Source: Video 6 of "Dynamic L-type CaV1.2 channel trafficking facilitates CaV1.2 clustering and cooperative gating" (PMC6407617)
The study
The authors express fluorescently tagged CaV1.2 channels in tsA-201 cells, a line derived from human embryonic kidney cells, and use live spinning-disk confocal and TIRF imaging to ask how the channels are distributed and transported inside the cell and near the plasma membrane, and whether this matters for channel function.

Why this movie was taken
It compares the channel signal with an organelle marker. A live tsA-201 cell expresses CaV1.2 tagged with RFP (red, left panel) and a glycosyltransferase-GFP marker of the Golgi (green, middle panel); the right panel is the merge, where overlap looks yellow. The channel was expressed with its accessory subunits α2δ and β3. No drug treatment is stated for this movie. It is a 4D confocal recording (z steps of 0.5 µm over time), with the two colours imaged sequentially, at room temperature. The printed clock runs from 5 to 245 s. Scale bar 10 µm.

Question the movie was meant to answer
How do the position and movement of the CaV1.2 signal relate to the Golgi marker over time?

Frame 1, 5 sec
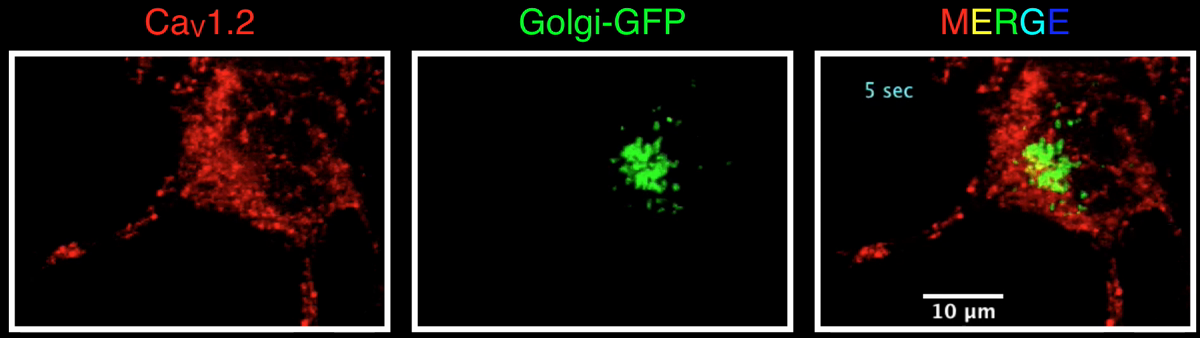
This tsA-201 cell is making CaV1.2, the pore-forming subunit of the L-type calcium channel, and holds much of it inside the cytoplasm. From other work, the channel is made in the ER, where β subunits protect it from degradation and so raise its surface level, while their effect on transport itself is debated (PMC9082888). It then crosses the Golgi, and α2δ supports its function at the plasma membrane. Channels are also endocytosed and recycled: in tsA-201 cells about 70% of surface delivery was attributed to recycling and 30% to new channel (PMC9082888). The glycosyltransferase-GFP marks Golgi cisternae, because such enzymes normally reside there. Following both markers tests whether the intracellular channel pool sits in the Golgi, moves with it, or occupies other compartments.

At 5 s the Golgi is a compact, lobed cluster beside a channel-poor region that is probably the nucleus, with a few separate Golgi elements around it. CaV1.2 spreads far more widely, as a dense granular to mesh-like pool and as puncta along thin cell processes, where there is no Golgi marker. The two overlap mainly on the Golgi's cytoplasmic flank, but only about a tenth of the channel signal lies over the Golgi. In other cells from this study the channel forms puncta that do not trace an ER marker, and the perinuclear pool takes up an endocytosed membrane dye within minutes. Recycling vesicles are therefore probable here, with some ER possible; neither is labelled. Overlap could be channel in transit or close neighbours below the resolution limit.

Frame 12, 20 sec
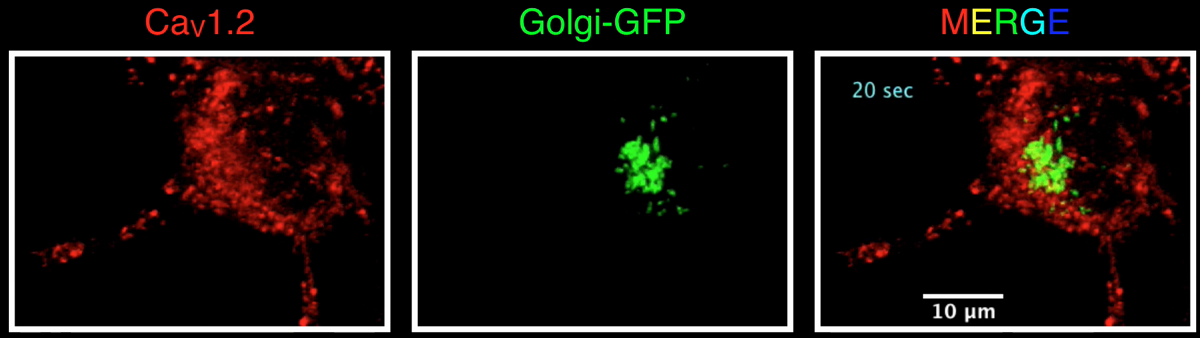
The CaV1.2 pool is rearranging locally within seconds, while the Golgi largely holds its place. Around the channel-poor region, short strands and puncta of channel shift, break up and regroup between successive time points, yet the dense cytoplasmic pool keeps its overall outline. This suits small carriers jostling or an ER network remodelling; without an ER or vesicle marker, the movie cannot separate them, and some puncta may simply change depth.

The Golgi cluster and its outlying elements only shift and change shape slightly, as expected if microtubules and dynein anchor the stacks near the centrosome (known from other cells, not shown here). Most of the moving channel therefore does not travel with Golgi enzymes.

Late in the interval, the channel clump at the far end of the longer process loosens and a few puncta reach about 1–2 µm farther out. Vesicle transport or movement of the tip itself could explain this. Overlap stays limited to the Golgi region, with no visible net export from it.

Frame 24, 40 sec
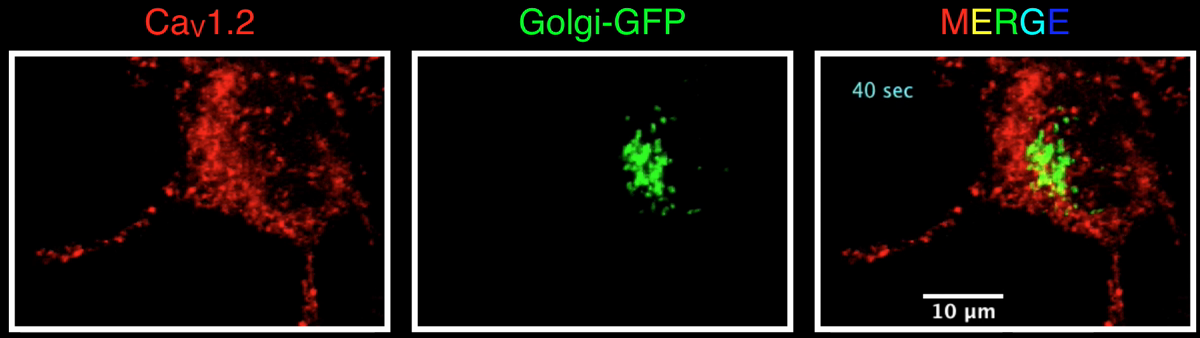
CaV1.2 is now redistributing most clearly inside the longer process. Its clump near the tip thins into a near single file of puncta, and signal fills much of the gap on the cell-body side. The outermost puncta advance no further, so the earlier outward step was not sustained delivery. Channel-bearing carriers probably spread along the process, perhaps on microtubules, though thinning or straightening of the process could also line them up. No Golgi enzyme is detectable there, so these channels are not in mobile Golgi fragments.

The Golgi itself sends out a small fragment. An outlying element below the cluster stretches at 20 s and divides by 25 s; one piece stays while the other moves about 3 µm away from the cluster by 35 s, roughly 0.2 µm/s. At 40 s no Golgi element lies that far out, so the piece has probably come part of the way back, or left the imaged depth. This speed suits motor-driven transport, which is a guess here. The travelling piece carries no more channel than the cytoplasm it crosses, so Golgi membrane can move without CaV1.2.

The main Golgi cluster becomes slightly narrower and more broken up but stays beside the channel-poor region. Nearby, short channel strands keep bending and regrouping while the main pool holds its place.

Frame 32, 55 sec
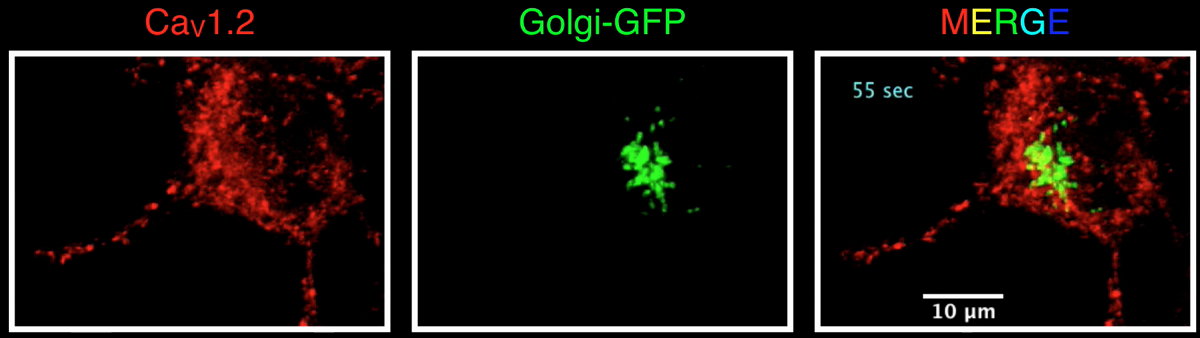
CaV1.2 keeps spreading through the longer process, while the Golgi consolidates slightly in place. Channel puncta and short strands now fill more of the process near the cell body, making a more even string, and the outermost puncta do not advance. This extends the redistribution seen earlier without showing its direction: carriers may enter from the cell body, return from the tip or come into view as the process shifts. No Golgi enzyme accompanies them.

The Golgi lobes look fuller and less separated, and a small element at the lower edge of the cluster joins it as a short projection. Such elements may be dynamic tubules or stacks that reconnect, but overlap in depth could look the same. Meanwhile the surrounding channel mesh regroups and becomes patchier below the Golgi. Small spots of overlap on the Golgi lobes and below the cluster may mark channel in transit, but they do not build up or leave as a stream, so most channel still moves independently of the Golgi.

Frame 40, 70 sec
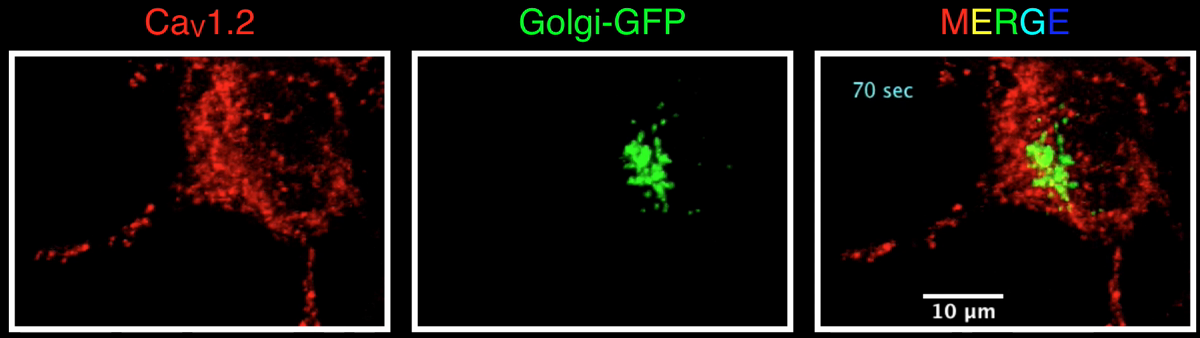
The channel supply line along the longer process becomes discontinuous, so the earlier filling near the cell body was not a lasting stream. Channel puncta at the root of the process merge into a short strand and then thin out, leaving a gap of roughly 3 µm. The remaining puncta gather into separate groups, one near the tip and one nearer the cell body; the outermost do not advance. The second process also loses signal at its root. Carriers may be moving in intermittent bouts, but similar losses in both processes could also mean that their roots shifted in depth.

In the cell body, the upper channel pool opens into a coarser mesh with channel-poor gaps, fitting ER remodelling, or vesicles regrouping. A bright punctum and neighbouring strand near the channel-poor region barely move, so some channel-bearing structures may be tethered.

The Golgi stays compact and in place, with only slight shifts of its small elements. Its stability while the channel rearranges further supports largely separate compartments; overlap does not grow.

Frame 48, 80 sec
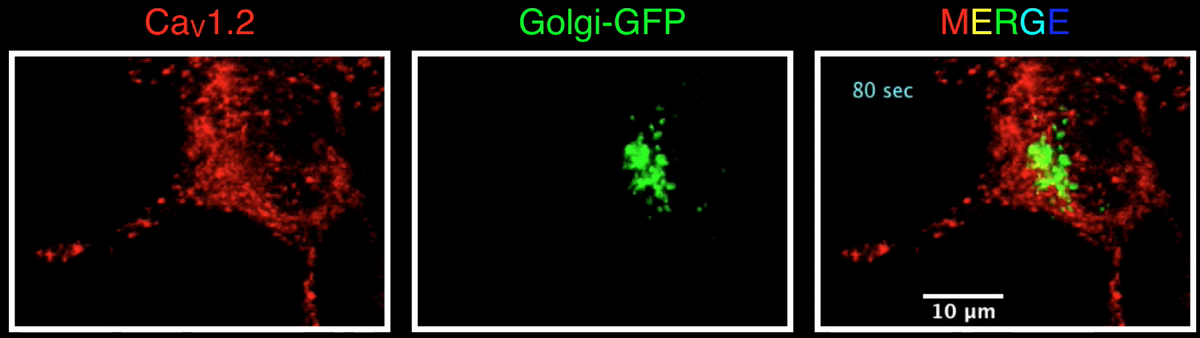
CaV1.2-bearing structures keep remodelling in the cell body within seconds. The coarse opening in the upper channel pool closes into short, roughly parallel strands by 75 s, so it was a passing rearrangement, and by 80 s this part looks patchier again. Small loops about 2 µm across form near the lower edge of the channel-poor region, and one collapses into a clump by 80 s. They could be ER loops or vesicles clustered around an unlabelled organelle. The bright punctum that had seemed tethered holds its place to 75 s, then gives way to a thin strand, so any anchoring was temporary or it changed depth.

At the root of the longer process, puncta partly refill the gap, while the outermost group does not advance. This supports intermittent filling over steady export, though a depth shift remains possible.

The Golgi stays in place, its small elements shifting by only about 1 µm. None follows the channel rearrangements, and no Golgi enzyme enters the process.

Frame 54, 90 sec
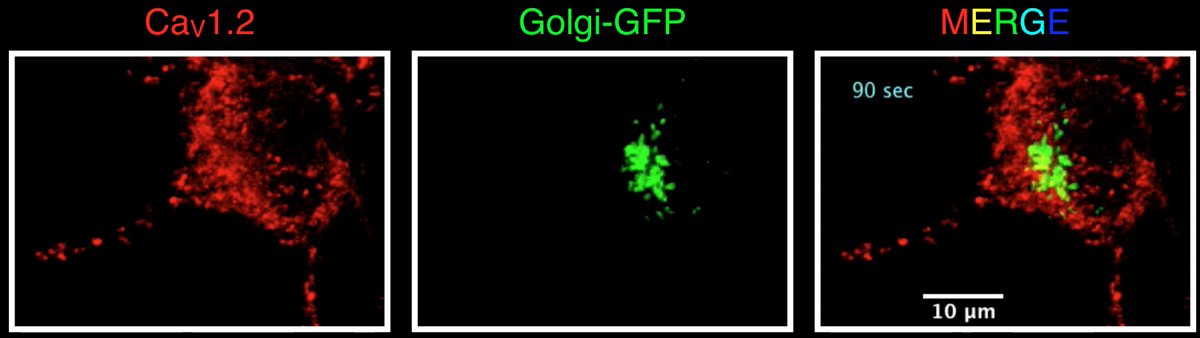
CaV1.2-bearing structures spread out within the longer process again. By 90 s the group near the tip loosens into a thin file of separate puncta and others occupy the gap on the cell-body side, while the outermost puncta do not advance. This arrangement resembles the one near 40 s, so the channels seem to shuttle or reshuffle locally rather than flow steadily outward. At the root, an elongated punctum just outside the cell body disappears as signal clumps at the corner; it may have moved inward by about 2 µm, but its identity cannot be followed between time points.

In the cell body, a small loop in the upper pool forms and is lost within seconds, and the band below the channel-poor region opens into coarser strands. This again fits ER remodelling or vesicle regrouping.

The Golgi lobes look slightly more segmented but stay anchored, and their overlap with the channel does not grow. No Golgi enzyme accompanies the channels in the process.

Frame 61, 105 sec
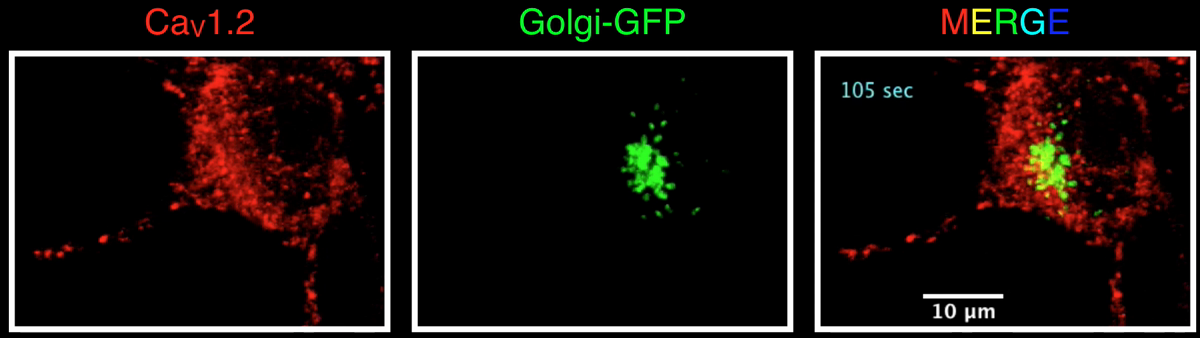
CaV1.2 becomes more abundant over the Golgi. Channel signal within the Golgi-marked area rises by about 20% between 95 and 105 s, while the neighbouring cytoplasmic pool barely changes, and overlapping spots become clearer along the Golgi's lower and cytoplasmic flanks. Channel cargo may be entering Golgi membranes, or channel-bearing vesicles may be gathering against or over them; the two cannot be separated at this resolution, and no stream in or out is visible.

Two small Golgi elements just above the cluster move apart. They are already distinct at 85 s, come within about 1 µm of each other at 90–95 s, and lie nearly 2 µm apart at 100–105 s. They therefore met, or passed close by, and separated again; a new fission is unlikely. Neither moves toward the cell edge, and no channel group moves with them.

Elsewhere CaV1.2 keeps remodelling on its own schedule. Signal at the root of the longer process branches and regroups, and the distal puncta stay in separate groups without advancing. Haze over the channel-poor region has thinned, so puncta outline it more clearly. This supports its being the nucleus, with channel-bearing vesicles or perinuclear ER around it.

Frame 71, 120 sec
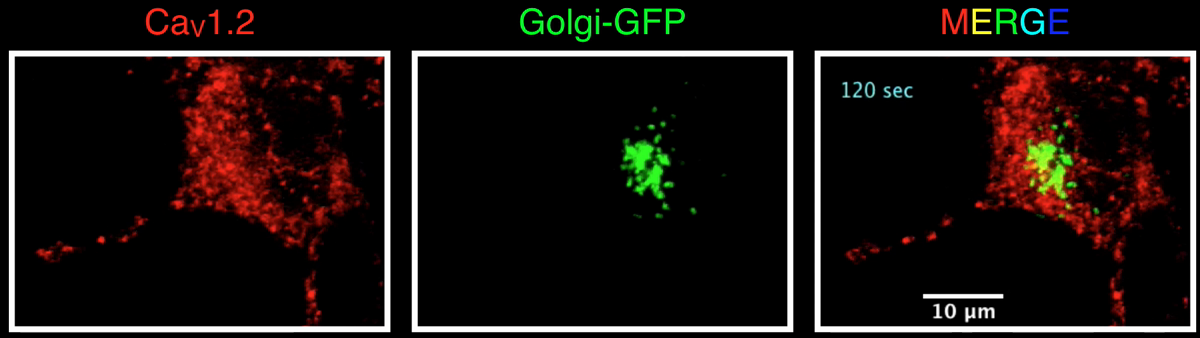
A CaV1.2-bearing punctum meets a small Golgi element. The bright punctum on the Golgi side of the presumed nucleus appears about 2 µm closer to the upper Golgi elements by 110 s, and is within about 1 µm of one from 110 to 120 s. It may be a carrier docking briefly or simply resting beside Golgi membrane; the 5 s gaps and possible depth changes prevent secure tracking, and the Golgi element does not move with it.

The Golgi also begins to put out a new small element: at 120 s a bud appears on the outer, cytoplasmic edge of its upper lobe, facing the dense channel pool. It could be a mini-stack or tubule leaving the ribbon.

Below the channel-poor region, scattered channel patches align into strands spanning several micrometres by 115 s and are partly rearranged by 120 s. Vesicles lining up on a track or ER remodelling could do this. In the longer process, the distal puncta regroup without advancing, and the gap at the root remains.

The two upper Golgi elements stay apart, and an outlying element rounds up nearly in place. The channel signal gained over the Golgi by 105 s is mostly retained, but it does not spread or leave as a visible stream of cargo.

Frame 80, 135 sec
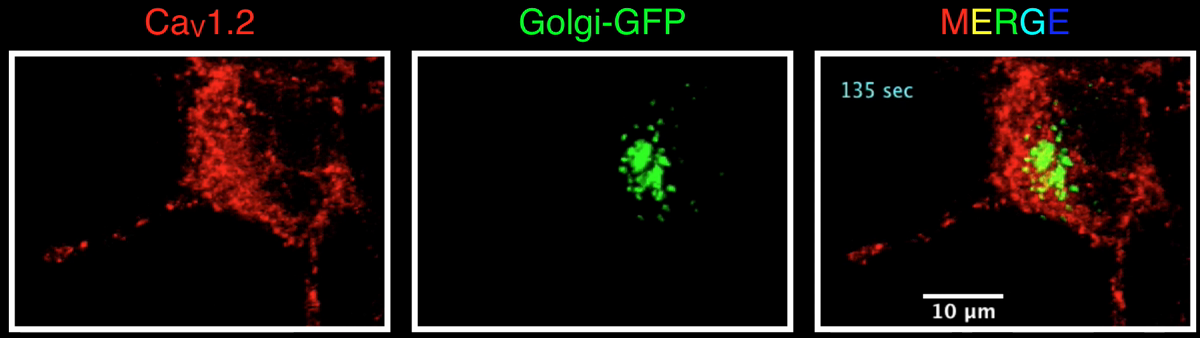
The Golgi releases a small element on its cytoplasmic flank. The bud seen at 120 s is separate by 125 s and then stays within about 2 µm of the lobe. By 135 s channel signal coincides with it, so this Golgi piece may contain or touch CaV1.2. Fission of a tubule or mini-stack is likely, although a stack rising into the imaged depth could look the same.

CaV1.2-bearing structures clear a channel-poor pocket several micrometres wide below the presumed nucleus. Puncta scattered there at 120 s are mostly gone by 125 s, leaving a channel strand along its nuclear side that breaks into pieces by 135 s. An unlabelled organelle may be displacing vesicles or ER, or the network may simply be retracting or leaving the imaged depth.

A bright punctum on the Golgi side of the nuclear rim appears about 2 µm farther from the main cluster by 125 s and meets a faint Golgi spot at 130 s before fading. It may be a carrier. One outlying Golgi element fades at 135 s, possibly by changing depth.

In the longer process, signal reappears near the root while the outermost puncta draw back slightly, again arguing against sustained outward delivery. Overlap within the main Golgi cluster is steady.

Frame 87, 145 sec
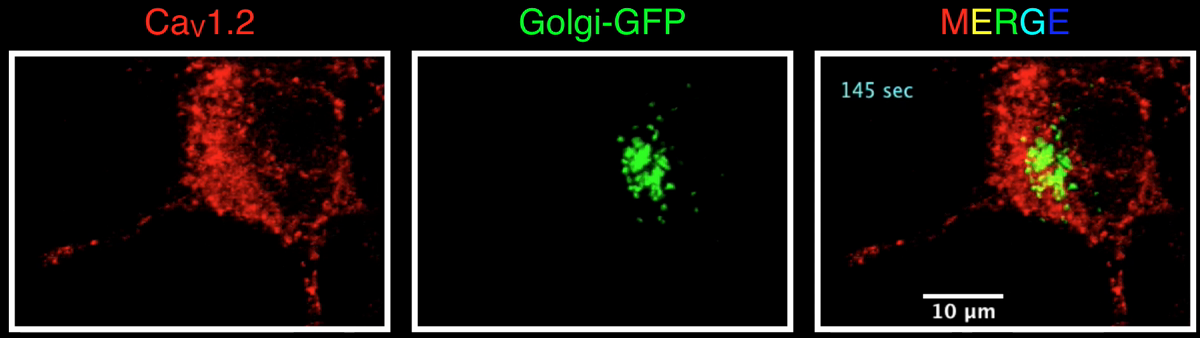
CaV1.2-bearing structures begin to re-enter the pocket below the presumed nucleus while drawing a sharper outline around the nucleus itself. A channel punctum appears inside the pocket by 140 s, and by 145 s patches and short strands occupy its Golgi side, although most of it stays poor in channel. The clump on its far side stretches into a narrower strand. Partial refilling suits passing retraction and return of vesicles or network better than a fixed vacuole, although a depth change remains possible.

Along the nuclear rim away from the Golgi, separate puncta become linked by a thin curved strand. This fits carriers lined up against the nucleus, or channel in perinuclear ER.

The small Golgi element that has separated on the cytoplasmic flank stays put, and its channel signal now stands clearly above that of the surrounding pool. This makes it the best candidate so far for Golgi membrane that truly holds CaV1.2. The main lobes look more finely segmented but remain anchored, with no change in overall overlap and no stream leaving them. In the longer process, the distal channels loosen into a thinner file without advancing, and no Golgi enzyme joins them.

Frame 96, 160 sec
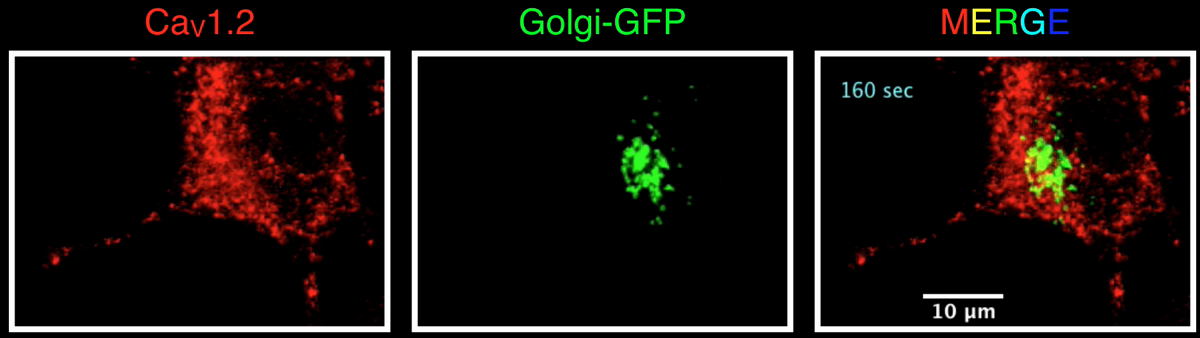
CaV1.2-bearing structures keep their place along the nuclear rim while their arrangement fluctuates. The linked strand looks more punctate at 150 s, but channel lines most of the same arc again at 155–160 s, so this is a lasting site of channel whose texture changes within seconds. Carriers gathered against the nuclear envelope, or remodelling perinuclear ER, could both do this. Over the nucleus itself very little channel haze is left. Below it, short strands and puncta keep regrouping where the pocket was, and no stable vacuole reappears. A bright channel patch about 2 µm long gathers at the outer edge of the main pool by 155 s and is gone at 160 s.

In the longer process, channels form a more regular beaded file by 150 s. By 160 s, mainly one compact distal clump and sparse puncta remain, with the outermost signal about 1 µm closer to the cell body. Short inward transport, tip retraction or a depth change could explain this.

The Golgi lobes look slightly more joined but stay put. The small flank element keeps its channel signal, while overlap in the main cluster and Golgi-enzyme traffic into the processes do not increase.

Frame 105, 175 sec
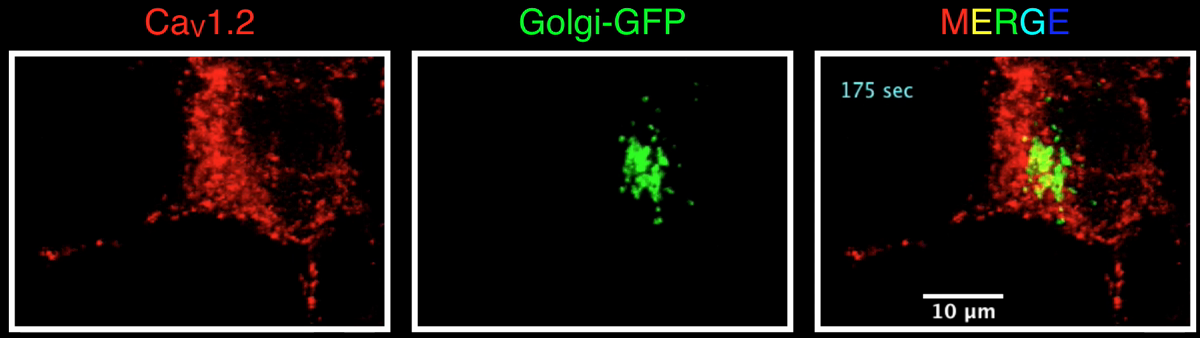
CaV1.2-bearing structures shift within both cell processes while the Golgi stays anchored. In the longer process, the compact distal clump loosens by 165 s. By 175 s it is a thin strand whose outer end has regained most of the roughly 1 µm lost earlier. That inward step was therefore reversible, which fits back-and-forth carrier movement or a flexing tip better than sustained retrieval. A gap still separates these channels from the clump at the root, so steady supply from the cell body is not evident. In the shorter process, channel signal changes from mainly a terminal clump to a string of puncta along its length, perhaps because carriers spread or the process came into focus.

Along the nuclear rim away from the Golgi, the curved band of channel is most continuous at 170 s and patchier at 175 s. It has occupied this arc throughout, so the place is stable even though the strand is not; vesicles held near the nucleus and perinuclear ER both remain possible.

The Golgi lobes become slightly more compact. The flank element stays rich in channel, overlap remains local, and no Golgi enzyme follows channel into either process.

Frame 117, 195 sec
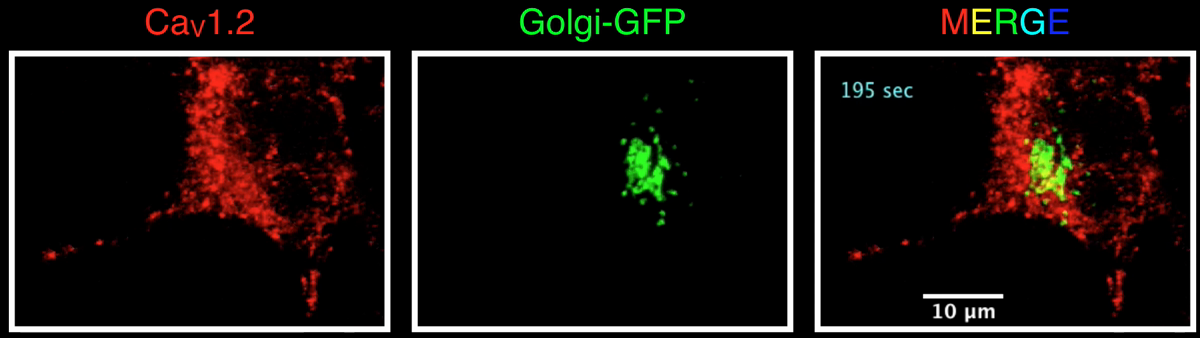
CaV1.2-bearing structures lose their link along the lower cell edge. A channel strand there joins the main pool to the root of the shorter process until 180 s, thins at 185 s, and by 190 s is broken by a gap of a few micrometres that remains at 195 s. Vesicles may have dispersed or an ER tubule retracted, although the edge could also have shifted in depth. Just above, channel strands and puncta frame a rounder pocket, roughly 5 µm wide, which is clearer of channel by 195 s than when it first opened. Its return below the presumed nucleus keeps an unlabelled organelle or vacuole possible.

The curved band on the far nuclear rim is patchy at 180 s and nearly continuous from 185 to 195 s, staying at the same place. In the longer process, channels separate into a beaded file without advancing.

The Golgi stays anchored and its enzyme does not enter the pocket rim or either process. The small flank element keeps its strong channel signal. Overlap is slightly clearer on the Golgi's lower flank, without visible export.

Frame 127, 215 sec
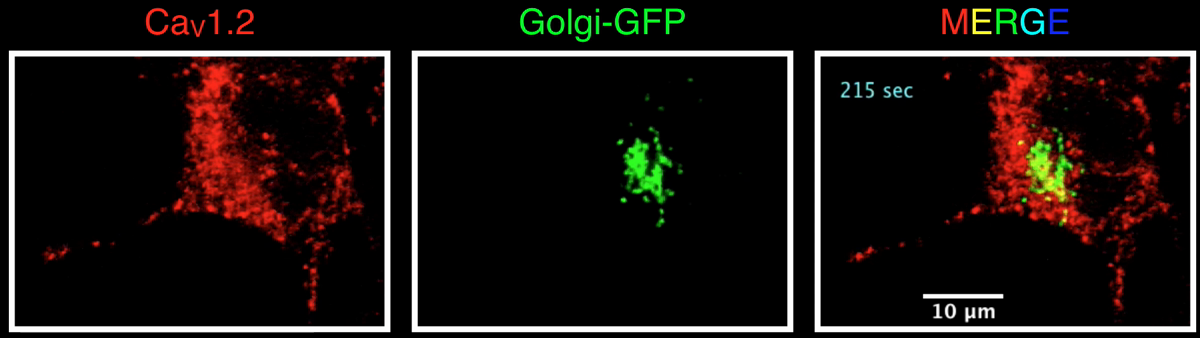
CaV1.2-bearing structures redraw the boundaries of the channel-poor regions while the Golgi stays anchored. Along the far nuclear rim, the curved band stays nearly continuous to 205 s, extends as a thinner strand farther down the rim by 210 s, then shows a gap above a bright punctum at 215 s. The pocket below remains, and by 215 s a continuous channel strand separates it from the presumed nucleus. This persistence allows an excluded organelle or vacuole, still unlabelled, but a strand only just formed cannot prove one.

The main Golgi lobes separate slightly, and the cleft between them widens by 210 s. Two small Golgi elements now behave differently. One on the lower cytoplasmic flank loses about two-thirds of its channel signal between 205 and 210 s yet remains nearly in place with its enzyme; the one that separated from the upper lobe at 120–125 s keeps its channel. Channel can therefore leave a Golgi-marked spot without carrying the enzyme away, or a neighbouring channel vesicle may simply have moved off; sequential imaging could miss brief contacts.

In the shorter process, channels form a thinner file reaching its root. The longer process changes little.

